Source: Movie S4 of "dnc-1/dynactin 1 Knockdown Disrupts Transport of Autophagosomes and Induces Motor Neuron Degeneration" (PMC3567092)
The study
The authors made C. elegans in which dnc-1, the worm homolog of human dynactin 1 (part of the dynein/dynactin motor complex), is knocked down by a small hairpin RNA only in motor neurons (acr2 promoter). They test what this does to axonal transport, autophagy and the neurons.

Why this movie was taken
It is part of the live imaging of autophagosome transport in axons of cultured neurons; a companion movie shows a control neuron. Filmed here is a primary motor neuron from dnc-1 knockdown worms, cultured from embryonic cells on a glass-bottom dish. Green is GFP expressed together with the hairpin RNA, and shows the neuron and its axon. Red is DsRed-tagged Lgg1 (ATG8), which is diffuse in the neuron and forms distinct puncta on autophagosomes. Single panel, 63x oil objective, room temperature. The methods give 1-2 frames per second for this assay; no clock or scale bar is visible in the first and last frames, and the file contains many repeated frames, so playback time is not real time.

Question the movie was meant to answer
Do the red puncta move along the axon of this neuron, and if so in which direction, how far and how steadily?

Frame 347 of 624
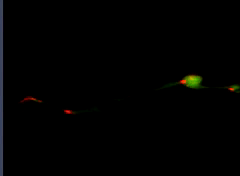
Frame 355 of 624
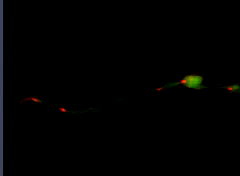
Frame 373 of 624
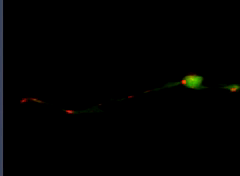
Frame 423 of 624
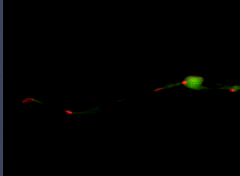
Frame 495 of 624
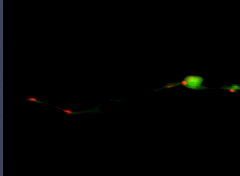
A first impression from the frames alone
The base cluster acts as a two-way holding station: it releases a carrier, takes one back and releases again, with no visible entry into the cell body. Seen: one large LGG-1 punctum holds the axon-cell body junction in every sampled frame. A small punctum appears outside it by frame 355 and travels away. A carrier returns and joins it by 565. LGG-1 stretches outward again (569-587), separate puncta lie outside it at 605-621, and signal gathers there again at 623. Known: retrograde autophagosomes normally reach the cell body, where degradation is completed. Inference: arrival at the junction may be a separate step from crossing it, for example dynein re-engagement at a proximal filter or a patch of mixed microtubule polarity. Delivery could then fail even when inward travel succeeds. Carrier identities are not continuous.

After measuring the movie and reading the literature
Autophagy spots come and go beside cell body
In one cultured worm motor neuron with reduced dynactin, autophagy-marker spots appeared outside a lasting cluster at the axon base twice and rejoined it twice, but whether they came out of the cluster, or could not get into the cell body, was not tested.

The tests that would decide this claim cannot be run here: marking the cluster, imaging in depth without saturation, labelling lysosomes, and filming more neurons. What follows is one neuron, with two departures and two rejoinings.

Neurons carry autophagosomes inward to the cell body, where most are cleared. The first reader proposed that a cluster at the axon base holds such carriers, releases them and does not let them in.

The traffic is real. An LGG-1 cluster sits at the base in all 312 frames. The axon beyond it is empty of red for about 16 minutes, until a spot appears just outside the cluster at file frame 351 and runs outward about 10 um in about 100 s. A spot returns, waits about 3 um outside for about 8 minutes, and merges at 561-567. A spot is outside again at 591, and signal rejoins at 621-623. Junction steps of +1100, -828 and +748 exceed the background range (-424 to +363); the first, -438, barely does. Against simple exchange, the cluster is saturated in 84% of frames, and axon signal nearly doubles before the return with no source seen.

The claim of no visible entry is not settled. For entry, the cluster dims after the merge and spots appear on the soma rim, and a spot from the other neurite earlier crosses the soma outline. Against entry, total soma-spot signal shows no clear rise, and rim contrast in a quiet window overlaps the later values. A two-dimensional image cannot place these spots inside the soma. A barrier is neither supported nor excluded.

Movement both ways near the base also occurs in the one control neuron, though its saturated soma hides any cluster or entry. The role of dynactin is therefore untested.

The source paper is the nearest known result: control vesicles move both ways, knockdown ones become trapped, and Fig. S2B shows puncta at an axon base. Fig. 7B is this cell and stops just before the first departure; its clock gives 10 s per image and about 41 minutes in all. What is new is only the time course at the base. Figures 10 and 11, on treated animals, were not opened.

Best explanation: a mostly stuck cluster beside a few bidirectional carriers (about 70%). Exchange with the cluster remains possible (about 20%). Known sorting at the axon base lists autophagosomes as largely nonpolarized, so it lends the barrier idea little support.

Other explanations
1. Exchange with the cluster (fusion/fission or docking/release): about 20%. For: +1100, -828 and +748, each with an opposite axon change. Against: saturation, 2D, 10 s sampling; -438 is marginal; axon signal rises without a source before the return. Untested.
2. A barrier that admits carriers to the base but not to the soma: about 5%. For: the cluster stays in place in 312 of 312 frames; total soma-spot signal shows no clear rise after the merge. Against: rim spots and junction dimming after the merge, and a spot from the other neurite crossing the soma outline. Not excluded, because 2D images cannot place spots inside the soma.
3. The spot at 351 came from the soma: about 25% for that one event (not exclusive of the above). For: a faint lower-rim spot at 325-343 (contrast 33 against 19-22) nears the junction, which brightens. Against: quiet frames reach 63.9 at the same rim, and soma red steps at about 323 and 351 suggest focus or compression.
4. Focus or compression alone: about 5%. For: green steps at about 115, 373 and 495. Against: separate spots move along the axon over many unique images.

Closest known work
Nearest: PMC3567092 (passages and figures opened): same cell; reports two-way movement, trapping and puncta at the axon base. Left as new: only the time course in 1 neuron of 2 departures and 2 rejoinings at the base, in the half of the movie after Fig. 7B ends.
PMC4814528 (passages opened, review): sorting at a pre-axonal exclusion zone and dynein-linked retrieval at the axon initial segment; lists autophagosomes as largely nonpolarized. Mainly vertebrate neurons; no such cluster in the passages read.
PMC9768381 (passages opened): dynein carries autophagosomes to the soma, where clearance mainly occurs; vesicles without a net 5 um move are binned as bidirectional/stationary. No dynactin loss or base cluster in the passages read.
PMC5235353 (abstract only): impaired dynein recruitment, amphisomes accumulate at axon terminals.
PMC8748971 (abstract only): focal lysosome accumulations after JIP3 loss.

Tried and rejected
Drift: only 2-3 px. Repeated frames: regular resampling; events span many unique images. Mass balance as proof of fission: rejected (84% of frames saturated, first step marginal, unexplained axon rise before the return). Bulk soma red as entry test: rejected because of global steps. Total soma-spot signal: no clear rise after the merge, counts against entry. Rim spots as proof of entry: rejected because a quiet window reaches 63.9. Control entry test: soma saturated.

